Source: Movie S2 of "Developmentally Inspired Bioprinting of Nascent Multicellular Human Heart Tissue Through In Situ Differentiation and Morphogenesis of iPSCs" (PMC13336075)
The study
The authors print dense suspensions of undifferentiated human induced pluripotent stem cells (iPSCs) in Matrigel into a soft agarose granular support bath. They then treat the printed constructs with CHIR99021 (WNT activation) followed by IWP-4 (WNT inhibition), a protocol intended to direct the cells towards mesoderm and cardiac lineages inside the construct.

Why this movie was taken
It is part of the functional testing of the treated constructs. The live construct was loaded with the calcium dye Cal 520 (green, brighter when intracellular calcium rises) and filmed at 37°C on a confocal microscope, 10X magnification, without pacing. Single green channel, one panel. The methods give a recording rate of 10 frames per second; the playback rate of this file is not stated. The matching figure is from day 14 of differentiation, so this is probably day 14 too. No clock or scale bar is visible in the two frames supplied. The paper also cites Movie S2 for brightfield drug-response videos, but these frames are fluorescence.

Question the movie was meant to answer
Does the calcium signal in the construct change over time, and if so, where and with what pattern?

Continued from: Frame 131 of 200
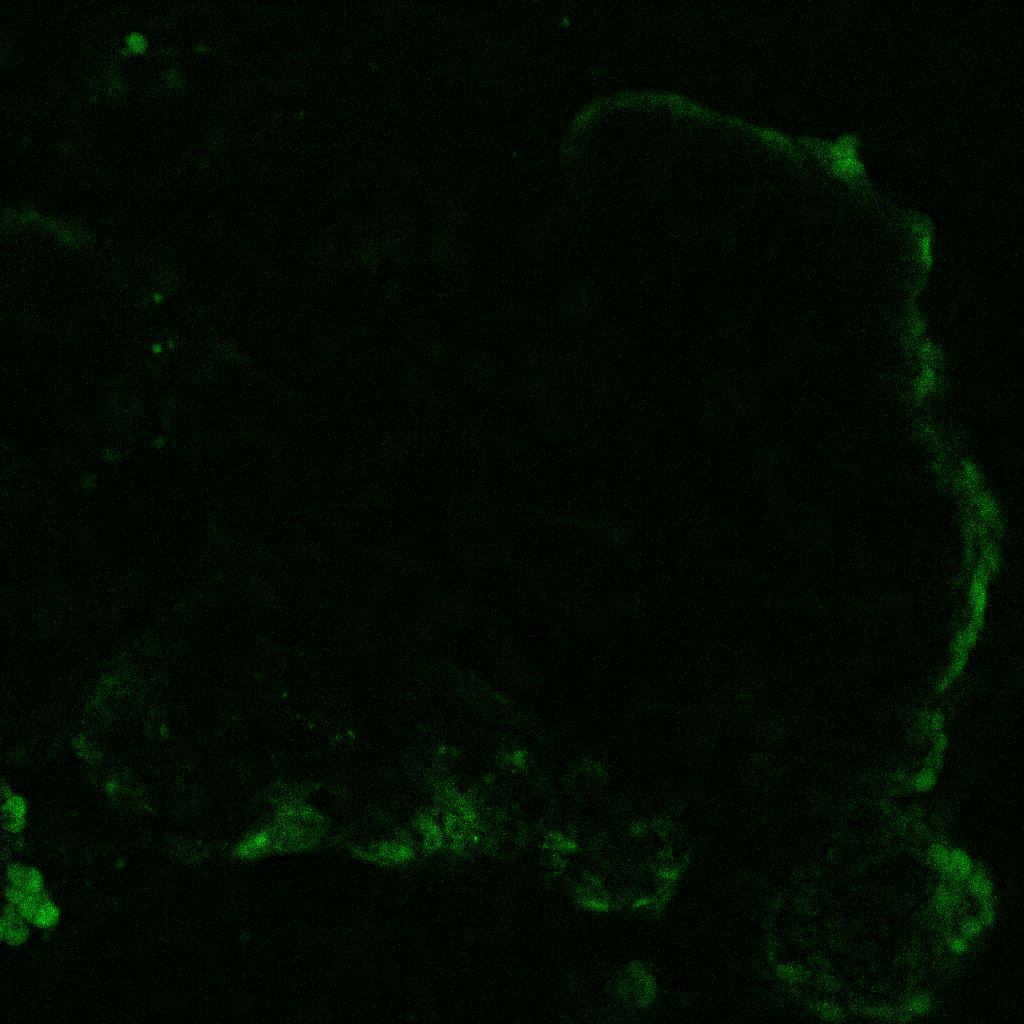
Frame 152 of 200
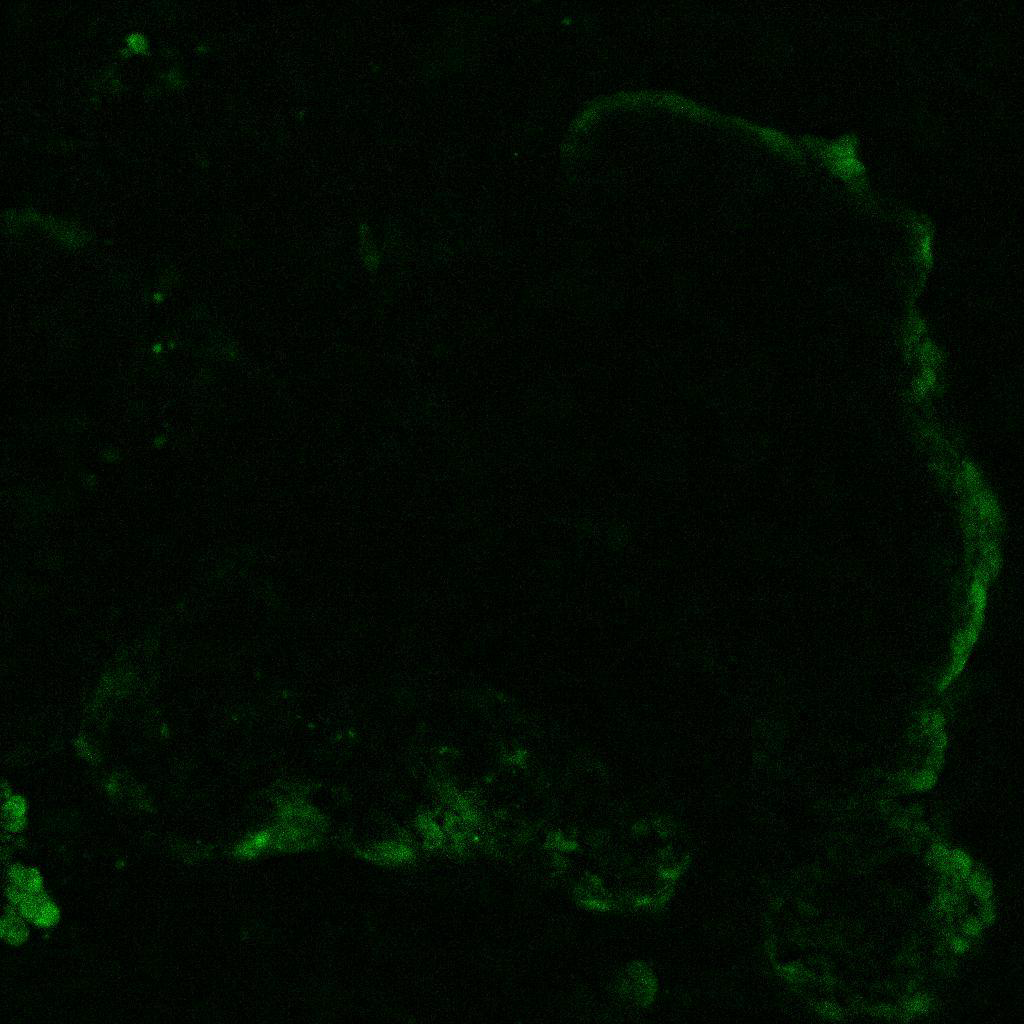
The wall and rounded structure fire a ninth unpaced transient, clear it, and are just starting a tenth. Cal 520 is at its low point at frames 135 and 136, rises through 137 to its peak at 138, falls steeply by 142, then tapers and flattens from about 148. The upstroke follows the eighth by about 17 frames, within the earlier spread, so pacemaking and reuptake stay sustained. The lower wall and rounded structure are pulled along at 138 and return by about 140 to 141. The basal band and inner strand flash and fade in place, as expected of thin active cells clearing calcium.

At frame 152 the lower wall is just beginning to rise, while the spindle-shaped cell inside the dark region is already clearly bright. It has flashed alone before, one to two frames ahead of the first and third beats but about five frames ahead of the fourth and sixth. It is therefore spontaneously active with a variable lead, and cannot be the trigger of every beat.

The round profile above the cup-shaped end flashes at frames 140 and 150, once with wall calcium still high and once with it low, as expected of an independent 10-frame rhythm.

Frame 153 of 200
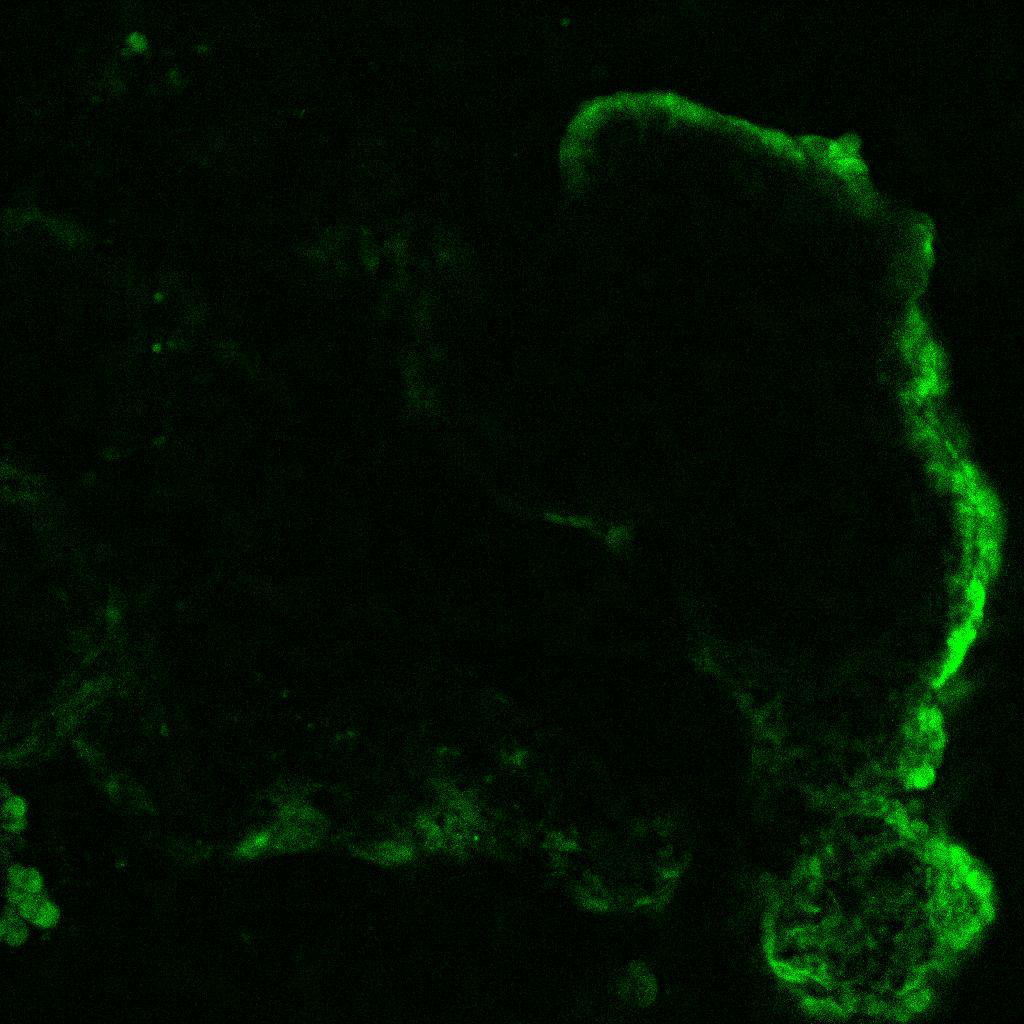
The wall and rounded structure fire a tenth unpaced transient, going from near-resting to strongly raised calcium along their whole length in one frame, 0.1 s or less if movie frames match the recording rate. The upstroke comes about 16 frames after the ninth, so the rhythm holds.

The spindle-shaped cell that was bright one frame earlier is now joined by faint patches around and below it, the inner strand and the basal band. These form a broken chain towards the wall's base, so the cell lies among beating tissue and brightens with it too. Since it has also flashed well away from wall beats, its one-frame lead here does not make it the pacemaker or establish a conduction path.

The lower wall and rounded structure have been pulled along in this same frame by about a seventh of a cell's width, less than half of their usual shift, although calcium is already close to its peak; contraction thus trails release again. The opposite-side band is well lit but not yet at full height, and the cup-shaped end does not change.

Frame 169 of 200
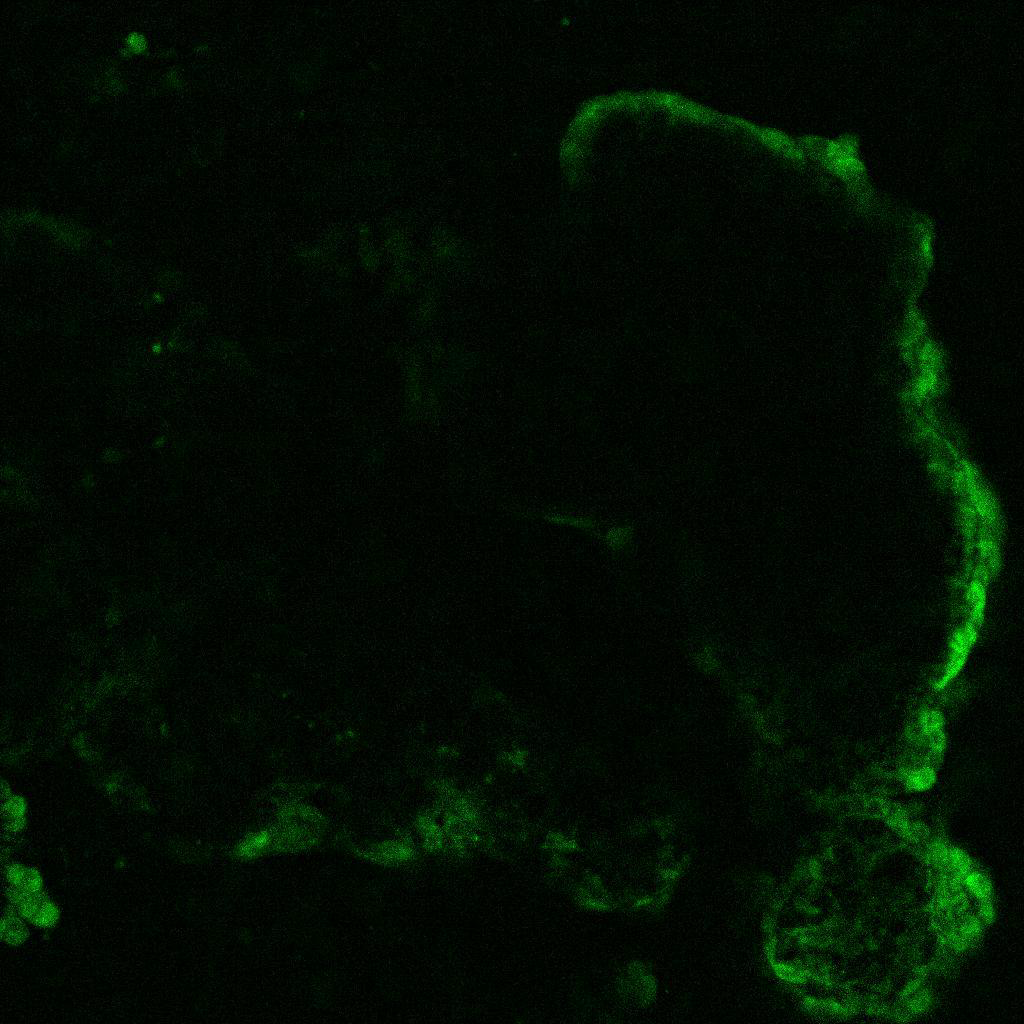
The wall and rounded structure clear their tenth transient and fire an eleventh, so pacemaking and reuptake persist without pacing. Cal 520 falls steeply in both by frame 158, tapers to its low point near frame 168, and is raised throughout by frame 169. The upstroke comes about 16 frames after the tenth, within the earlier spread, near 37 per minute if movie frames match the recording rate.

At frame 169 the wall is at about half of its rise, while the deeper patches and inner strand are at three quarters or more and the opposite-side band at about a quarter. This repeats the interior-first, far-side-last order. The lower wall and rounded structure have hardly moved, so release again precedes contraction. The tenth twitch itself was over by about frame 156.

The spindle-shaped cell does not light up before this beat, so it is not needed to start one. The round profile above the cup-shaped end flashes at frame 161. One cell in the separate round cluster has begun a slow climb in Cal 520 that continues across the wall's beat, while its neighbours stay level.

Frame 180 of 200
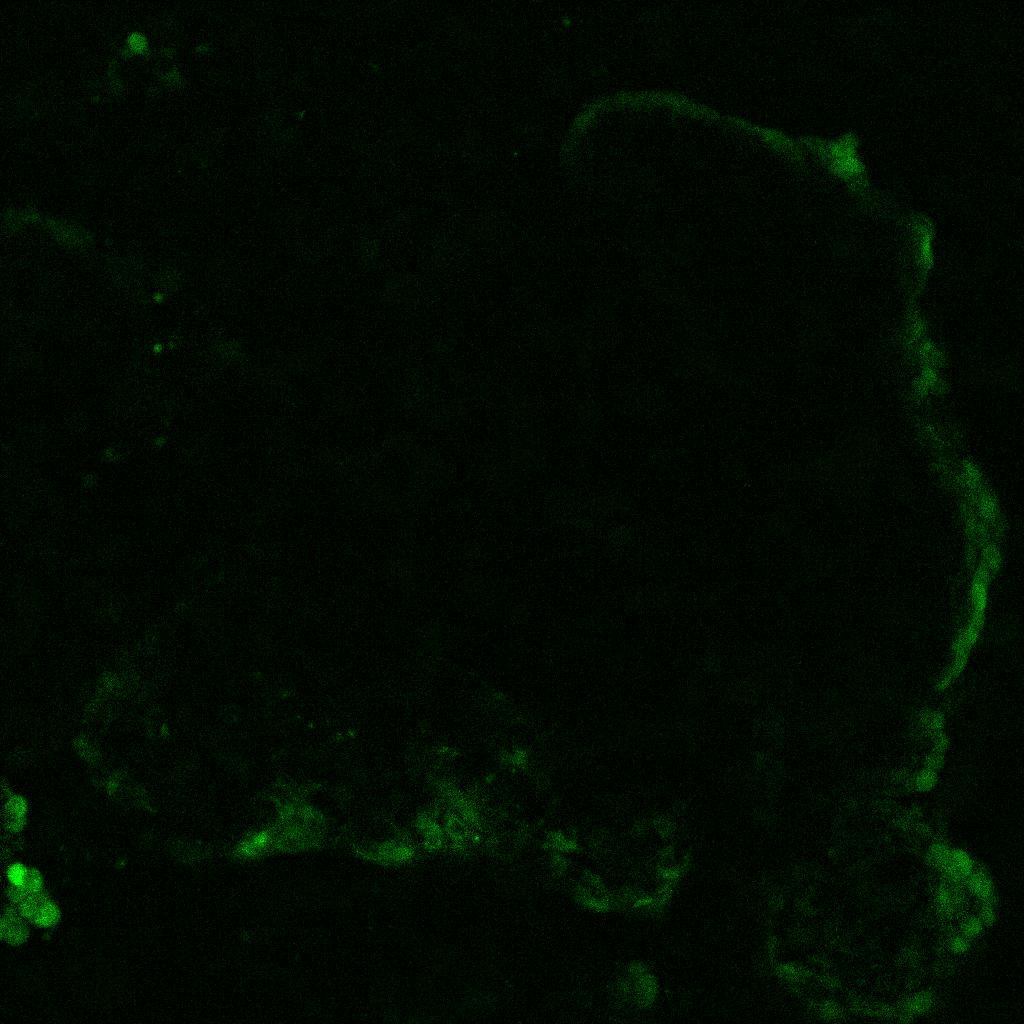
The wall and rounded structure complete their eleventh release and then clear it. Cal 520 peaks in both at frame 170, one frame after the partial rise, is already falling at 171, drops steeply by about 175 and tapers to 180 with no new rise. If movie frames match the recording rate, most recovery again takes about 0.4 s, so reuptake is not visibly failing. The lower wall and rounded structure are pulled along at 170 and 171 and are back by about 173, after calcium began rising and well before it cleared.

The inner strand and the far part of the basal band dim in place from 171, faster than the wall, so these thin cells have briefer visible transients. The opposite-side band appears in strength only at 170 and then decays over several frames with calcium. The round profile above the cup flashes at 172, early in the wall's recovery.

One of the non-participating round cells brightens steadily from 170 to 180, to about twice its earlier level, without moving and while its neighbours stay unchanged. A focus shift would affect them together, so this is probably a sustained calcium rise in that one cell, as in a cell losing calcium control, though its viability was not tested.

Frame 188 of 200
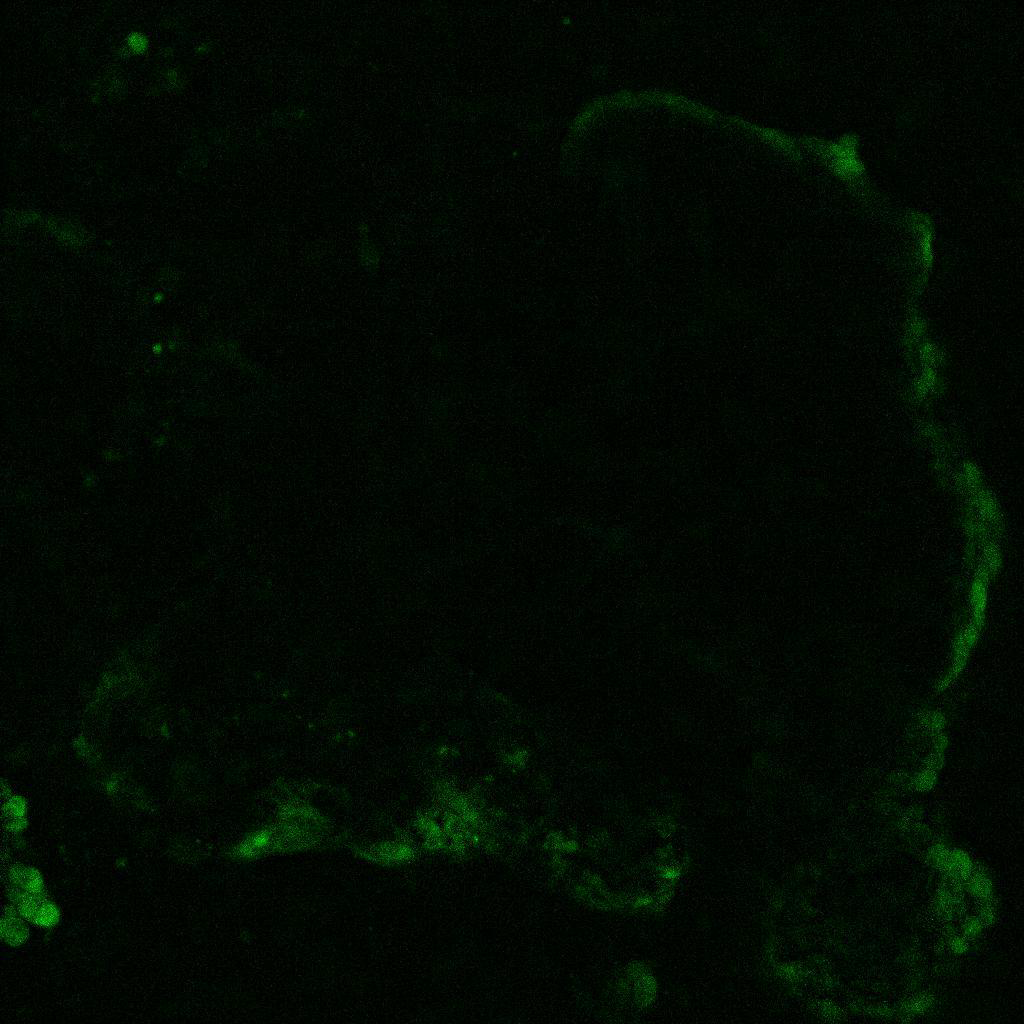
The wall and rounded structure fire a twelfth unpaced transient. Calcium lies near its minimum through frame 184, is at nearly half of its rise by 185, peaks at 186 and is falling at 187. The upstroke comes about 16 frames after the eleventh, so pacemaking stays within its earlier range. The lower wall has not moved at 185 but is pulled along at 186 and 187, again release before contraction.

At frame 188 everything is back at rest, after one frame. Eleven earlier recoveries needed about four frames plus a slow tail, and pumping could hardly become this fast. The contracted tissue resets in the same step, and the round cell that had climbed to about twice its earlier signal drops to its original level at once. A cut or loop in the file is therefore much more likely than sudden clearance, and beat timing should not be carried across it.

The spindle-shaped cell flashes alone at frames 181 and 182, about four frames before the wall, and the round profile above the cup-shaped end fires at 182. Both again keep time that is not locked to the wall.

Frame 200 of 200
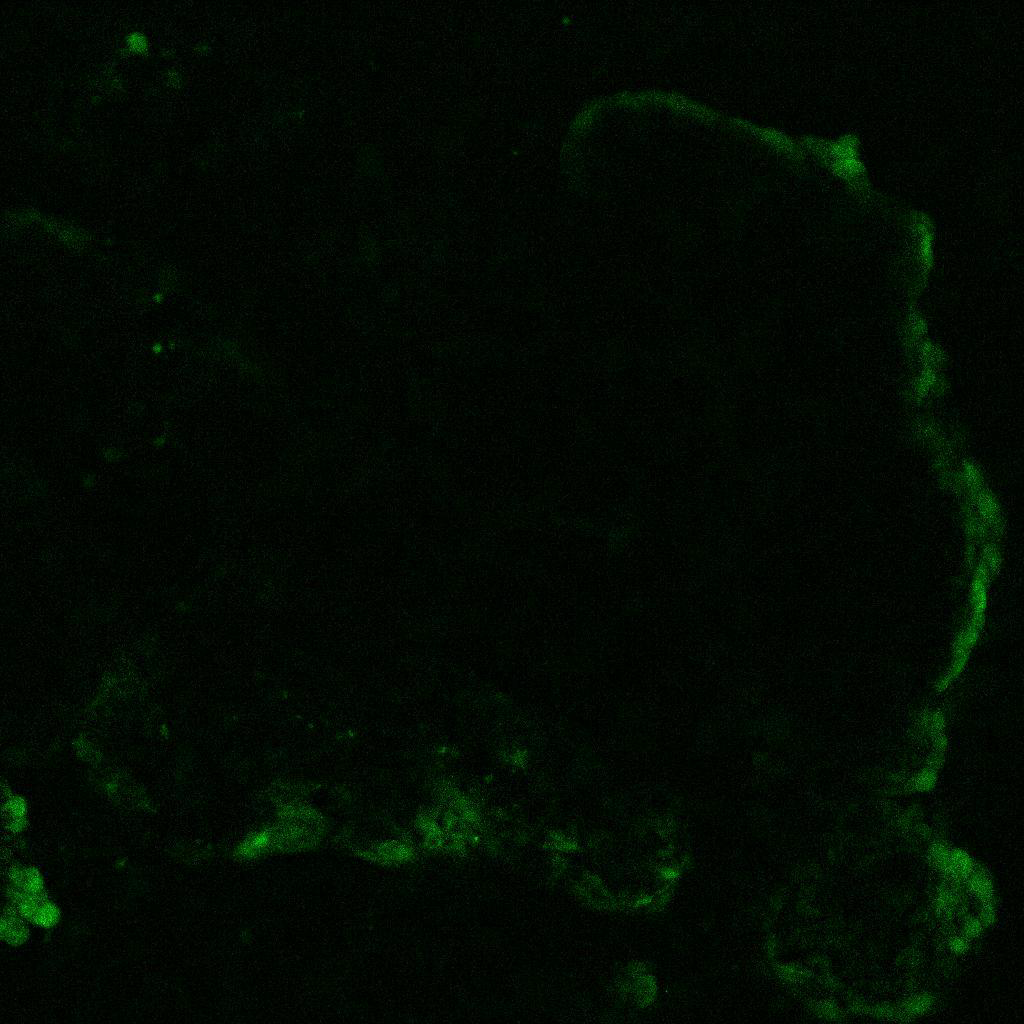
The wall and rounded structure fire a thirteenth unpaced transient and clear most of it. Cal 520 is low through frame 190, partly raised at 191, peaks throughout both at 192, falls steeply to 196 and tapers to near rest by 200. Reuptake and twitch have their usual pace, which strengthens the case that the one-frame reset at 188 was a break in the file. This release comes only about 6 frames after the twelfth yet is full-sized, whereas a true premature beat would probably be weaker, so I would not call it an arrhythmia. The round cell that had brightened stays at its original level throughout, as if these frames come from an earlier time. They also lead smoothly into frame 1: wall calcium continues its decay, and the next wall beat and the round profile's next flash then fall at their usual intervals. The file probably starts partway through a looped recording.

The inner strand and basal band flash at 192 and mostly fade in place by 194 to 195 while the wall stays high. The round profile above the cup-shaped end fires alone at 196. The lower-border groups and round cells again stay out.

Overall, calcium cycles repeatedly and nearly synchronously in one connected, twitching tissue, roughly 37 times per minute if the recording rate holds, beside a few cells that keep other time. That fits coupled, spontaneously active cardiomyocytes, but their identity and pacemaker site remain unproven.

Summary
The construct contains a connected, excitable tissue that cycles calcium and contracts without pacing. The curving wall and the rounded structure at its lower end raise Cal 520 nearly together in thirteen transients, starting at frames 7, 22, 40, 57, 73, 88, 103, 120, 137, 153, 169, 185 and 191. The first twelve are about 16 frames apart (15 to 18), or 1.6 s (37 per minute) if movie frames match the 10 per second recording. Calcium rises within about 0.2 s, falls by about three quarters in the next 0.4 s, then tapers. This fits calcium entry and store release, followed by clearance through SERCA and the sodium-calcium exchanger, in cells coupled by gap junctions. Entry through L-type channels, ryanodine-receptor release and SERCA refilling are known from other iPSC cardiomyocytes [PMC7434870] and not shown here.

At each beat the lower wall and rounded structure are pulled along the wall by about a third of a cell's width while the far tip moves towards them, a shortening of roughly 1%. The twitch is over within about 0.3 s, with calcium still raised. The one-frame reset at 188 is a break in the file. Frames 188 to 200 lead smoothly into frame 1, so the file probably starts partway through a looped recording, and the short last interval is not an early beat.

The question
The movie clearly shows that calcium changes over time: it rises and falls repeatedly, fast up and slower down, at nearly regular intervals. The changes occur along the whole wall and rounded structure, in strands and patches in the dark region, and in a cell band on the opposite side. Frames 6 to 17 show one full cycle, 152 to 153 the abrupt rise, and the kymograph the sustained rhythm.

The lower-border groups and most separate round cells do not join. Two small sites keep other time. A round profile above the cup-shaped end of the lower border flashes 18 times between frames 6 and 182, about every 10 frames (58 per minute), at all phases of the wall's cycle. A spindle-shaped cell in the dark region flashes alone at frames 6, 38, 52, 83, 152 and 181, one to five frames before a wall beat, and also brightens with the wall.

Where each beat starts is not settled. In frames that catch a partial rise (22, 57, 88, 120, 169), the deeper patches and inner strand are further along than the wall and the opposite band lags, by a fraction of a frame. Spontaneous cardiomyocyte activity is the likely explanation, but cell identity is not proven.

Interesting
First, the construct holds more than one rhythm. I am confident that the round profile is not locked to the wall, but not why. It may be an uncoupled cardiomyocyte cluster or another oscillating cell type. Loss of regional calcium synchrony has been reported in iPSC-cardiomyocyte clusters [PMC4710702]. Staining for troponin T and connexin 43 after imaging, plus local electrical stimulation, would separate these.

Second, the interior patches and strand seem to activate before the wall, and the opposite band after it. Confidence is low to moderate, since movement through focus could alter faint signals. The spindle-shaped cell does not lead every beat, so it is unlikely to be the sole pacemaker. Faster line scans or voltage mapping, with contraction blocked by blebbistatin, would test this.

Third, contraction follows release. At frames 22, 88 and 103 calcium is up while the lower wall is still at rest, and the pull comes one frame later. This supports excitation-contraction coupling with good confidence, though the delay, at most about 0.1 s, is not resolved. Faster simultaneous brightfield and calcium imaging would measure it.

Fourth, one non-beating round cell doubles its Cal 520 between about frames 150 and 181 while its neighbours stay level. A failing cell losing calcium control is a guess; a viability dye would test it.

